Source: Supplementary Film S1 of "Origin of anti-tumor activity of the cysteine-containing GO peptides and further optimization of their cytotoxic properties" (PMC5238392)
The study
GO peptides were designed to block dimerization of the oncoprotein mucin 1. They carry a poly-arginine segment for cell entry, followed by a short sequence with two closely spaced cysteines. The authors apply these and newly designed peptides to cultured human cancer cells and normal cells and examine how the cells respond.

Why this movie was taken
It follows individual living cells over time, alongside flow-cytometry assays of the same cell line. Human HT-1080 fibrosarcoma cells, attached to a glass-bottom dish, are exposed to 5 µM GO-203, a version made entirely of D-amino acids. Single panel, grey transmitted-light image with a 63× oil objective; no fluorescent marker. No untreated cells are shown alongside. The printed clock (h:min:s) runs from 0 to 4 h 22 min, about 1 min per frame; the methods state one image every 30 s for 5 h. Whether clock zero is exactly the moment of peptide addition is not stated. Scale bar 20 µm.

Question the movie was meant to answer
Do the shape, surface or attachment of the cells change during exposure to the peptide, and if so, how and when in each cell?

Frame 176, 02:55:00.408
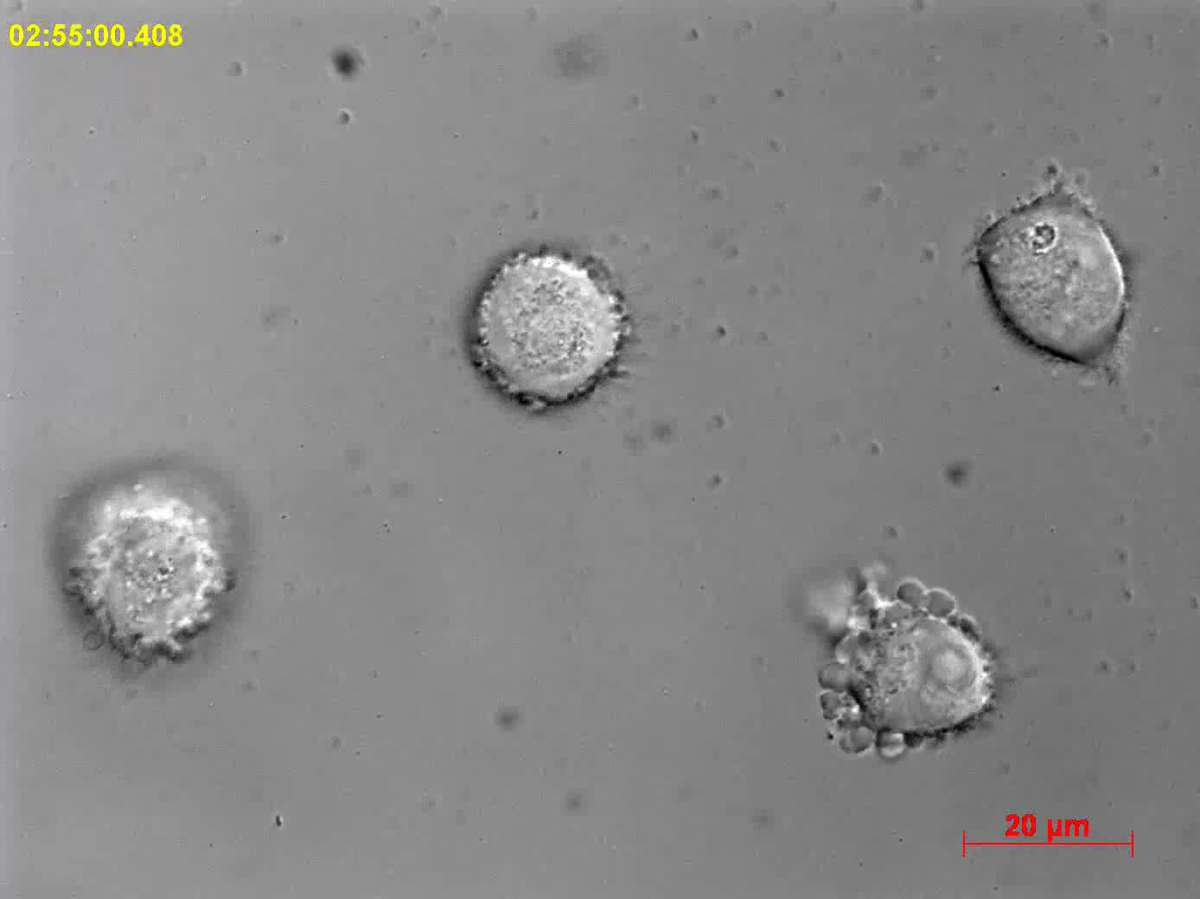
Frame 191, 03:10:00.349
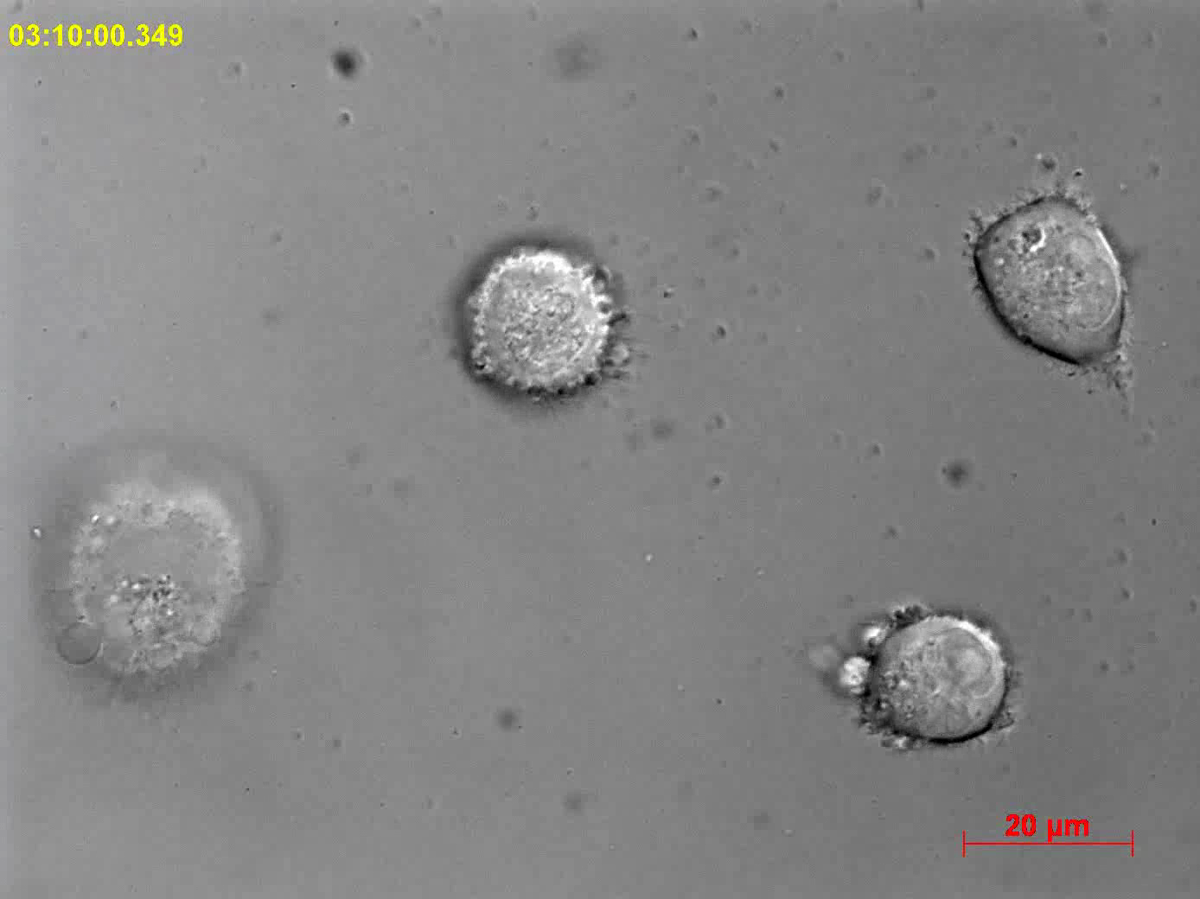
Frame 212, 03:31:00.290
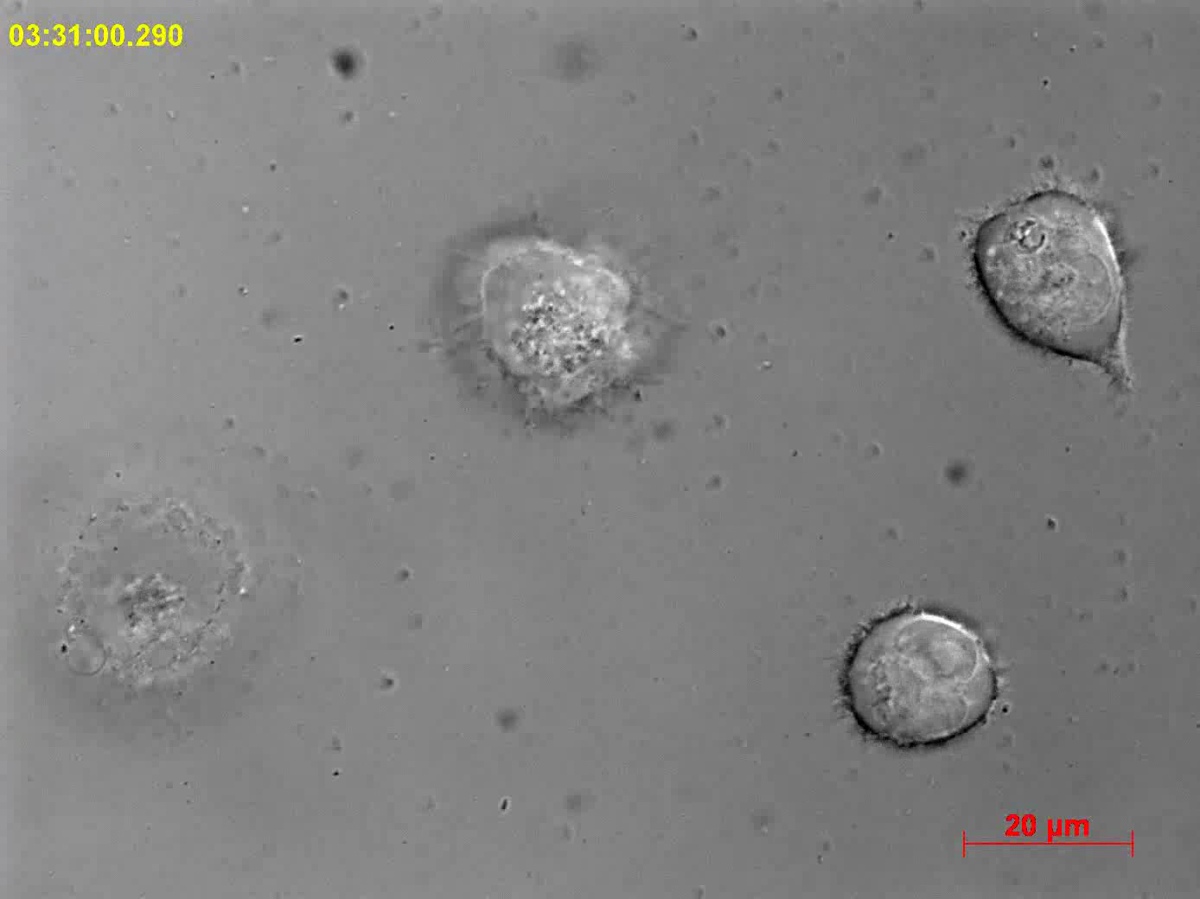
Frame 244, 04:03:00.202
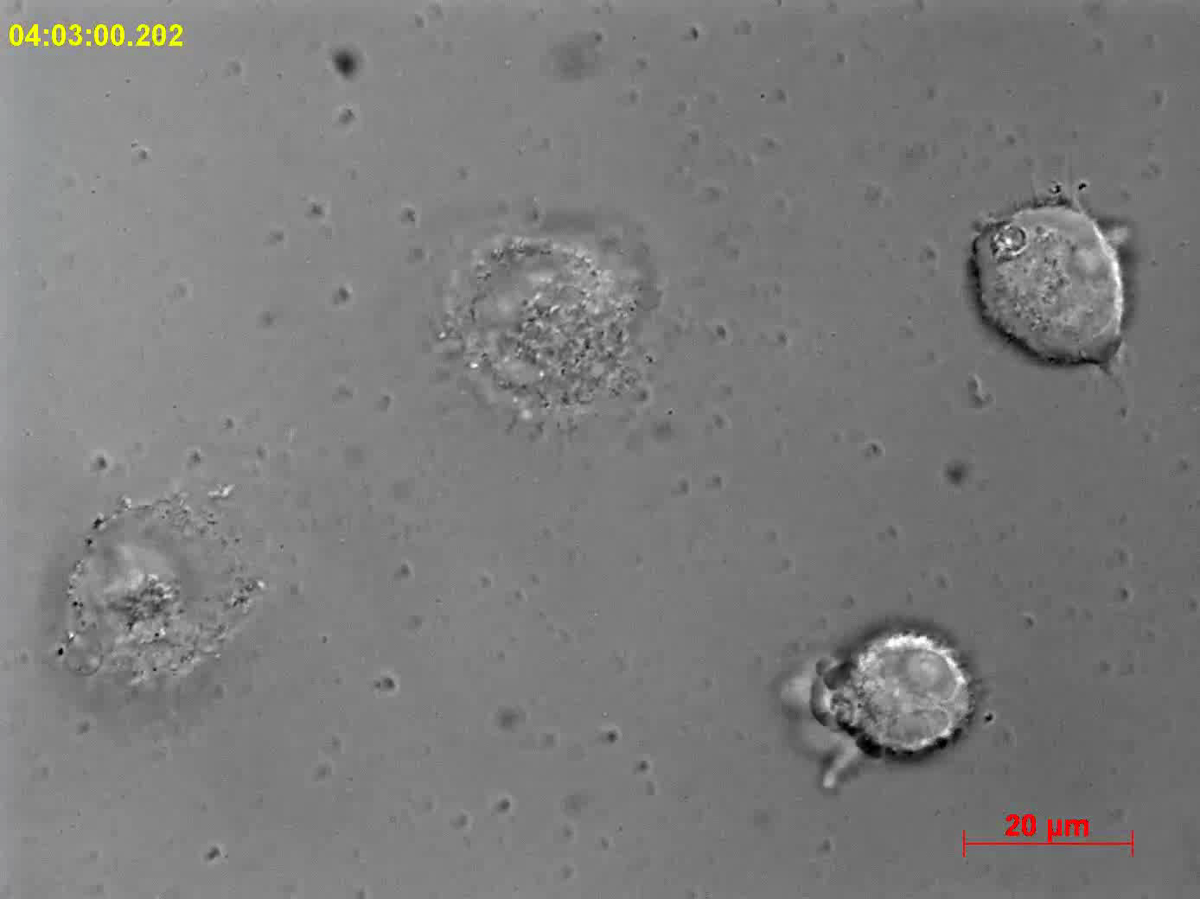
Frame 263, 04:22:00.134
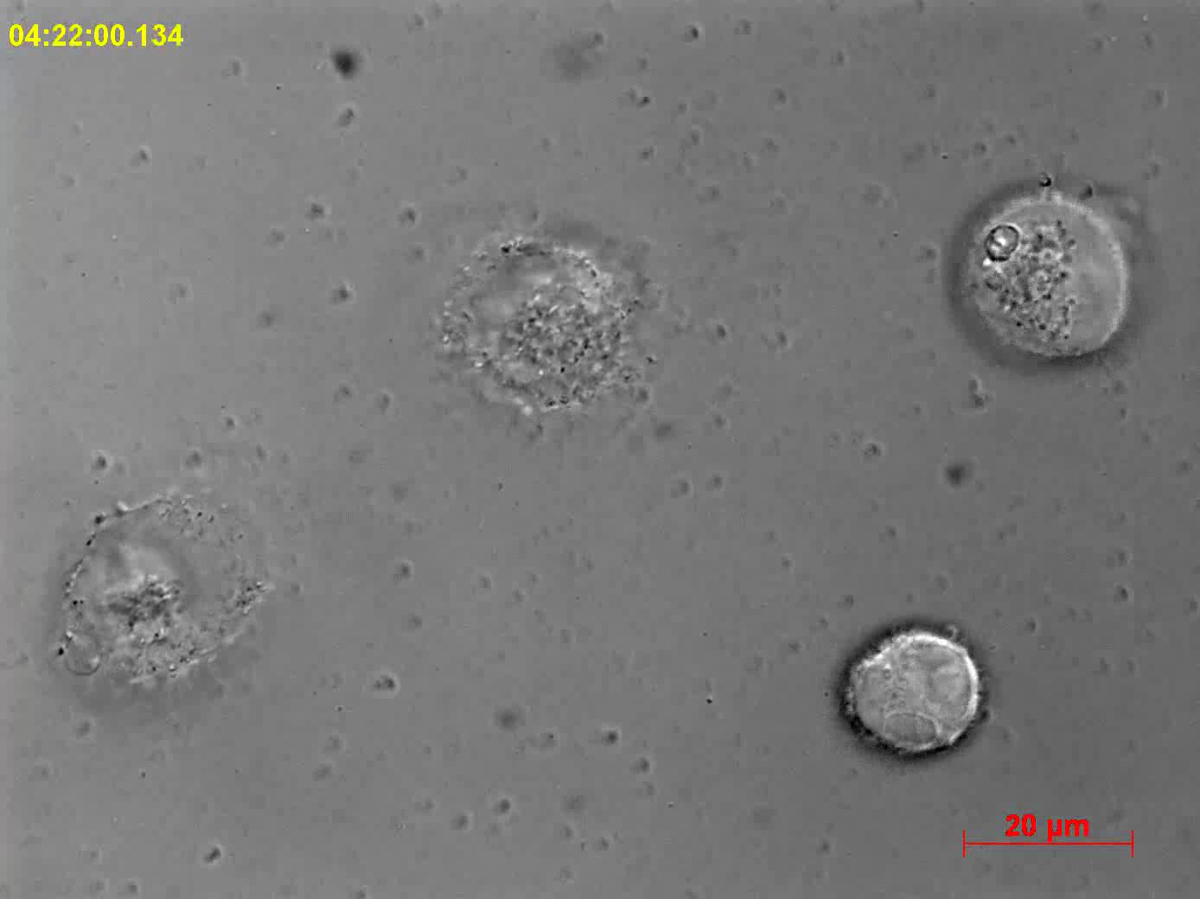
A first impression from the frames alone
Lysis looks two-staged: a pale, round, haloed disc persists for tens of minutes, then flattens into an angular remnant. Seen: the isolated cell first became a pale, broad round disc inside a wide faint halo (frames 191–210). Around frames 212–225 the halo faded and a flat, granular, irregular outline appeared. The central cell repeated this with a haloed disc (frames 218–233) and then a flatter textured remnant by about frame 240. Inference: an early leak may lower refractive index and let water in while a domed envelope still stands, and that envelope later opens or deflates. This would separate permeabilization from final membrane collapse, as described in other lytic deaths. The halo could instead be the defocused upper part of a lifted cell that slowly sinks.

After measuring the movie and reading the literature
Dying cells go pale, then change again later
In two of the two cells followed to the end, the dying cell first lost optical contrast while keeping a rounded outline, and about 22 minutes later went through a second, smaller change that left a flat-looking remnant.

What is missing comes first: there is no z-stack, mass measurement, dye, untreated control or second movie. Leak, swelling, height and rupture are therefore untested. What can be checked is the sequence of appearances, and it is there in two of the two cells followed to the end.

The isolated cell blebs, then over frames 187-190 loses contrast and draws its blebs into a pale round disc that keeps its granules. It is nearly unchanged over frames 200-210. At frame 211 contrast falls again, by 13 %, the halo weakens, and over the next dozen frames the granules sharpen and the outline turns angular. The central cell pales at frame 211, fades, and falls again by 18 % at frames 233-234 with a lopsided movement of its lower edge. The delay is 22-23 min in both. A third cell only begins to pale before the movie ends; the fourth does neither.

A global focus jump is unlikely: when one cell changes for the second time, the intact right-hand cells, and at 234 the flat remnant, change by 3 % or less. Video refresh frames miss the events. But frame 211 is shared by the isolated cell's second change and the central cell's paling, and a local disturbance there is not excluded.

Several measurements weaken a collapse reading. The isolated cell's second drop is undone within about 20 min as the remnant sharpens. Living cells also show single-frame drops near 8 %. The central halo has no single-frame step, its fine texture rises smoothly, and its plateau is poor. Automatic area does not fall at the second change in either cell, though its outlines are unreliable. The halo precedes paling, so it does not mark a leak; it is probably the out-of-focus top of a raised cell. Settling onto the glass is a serious rival for the second change.

The likeliest account remains the usual lytic end: barrier loss with a standing pale dome, then failure, deflation or settling of it. The paper shows this film only at 1 h 20 min and discusses blebbing to about 1.5 h; the late phase is not described. The biology is established: PMC10987646 documents ballooning, early leak and later rupture in ferroptosis, with parallels in pyroptosis and secondary necrosis and retained organelles. What remains new is two label-free examples with a similar delay in one cell line under one treatment.

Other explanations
1. Stage or focus jump: about 0.07. Against: at 233-234 the sharply focused remnant and both other cells change by 3 % or less while the central cell drops 18 %. For: the isolated cell's second change and the central cell's paling share frame 211, and left-side background texture rises then. The particle-focus test was inconclusive and the fixed dark spots may lie in the optics, so a local disturbance at 211 is not excluded.
2. Compression refresh of faint halos: about 0.03. Against: event frames miss the 12-frame cycle. Faint background is about 90 % unchanged between frames, so halo timing alone is imprecise.
3. Lifted cell settling back without envelope failure: about 0.25. For: halo before paling, gradual granule sharpening, recovery of contrast, no fall in area. Against: the second drops occupy one or two frames, with asymmetric edge movement in the central cell.
4. One continuous loss: about 0.1. For: central cell fades until about 226, including -9.1 % at 220. Against: isolated-cell plateau at 200-210.

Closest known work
Nearest: PMC10987646 (passages opened): ferroptotic cells swell and balloon, wild-type cells lose the balloon by 5 h, NINJ1-deficient keep it; an early small-molecule leak precedes complete rupture. Same order; differs in trigger and cells, and has dyes and genetics.
PMC9754625 (passages opened): glycine or NINJ1 loss sustains the ballooned form of dead pyroptotic macrophages.
PMC10657445 (passages opened): in secondary necrosis NINJ1 loss lowers large-protein release but not small-dye entry; swelling activates NINJ1.
PMC6294780 (passages opened): single-cell pyroptosis, restrictive pores, swelling, then sudden rupture.
PMC6994697 (passages opened): label-free phase imaging, steep mass loss at rupture including secondary necrosis; nearest in method.
PMC10611922 (passages opened): organelles retained in the corpse after soluble proteins leave.
PMC8720079 (one passage; abstract): GSDME leakage kinetics in secondary necrosis.
GO-203 search: listings only, none opened.
Left as new: two label-free examples in peptide-treated HT-1080 cells with a similar delay; no new mechanism.

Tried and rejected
Radial kymographs with global or far-ring background: illumination bias; replaced by late-frame reference. Halo depth as main measure: sham drift up to 2 %, central cell has no single-frame step. Particle counts and particle contrast as focus test: detector fired on noise, inconclusive. Automatic area: outlines include halo and spikes; as it stands it does not support deflation. Keyframe explanation tested and rejected. Not done: formal step-versus-ramp model comparison.

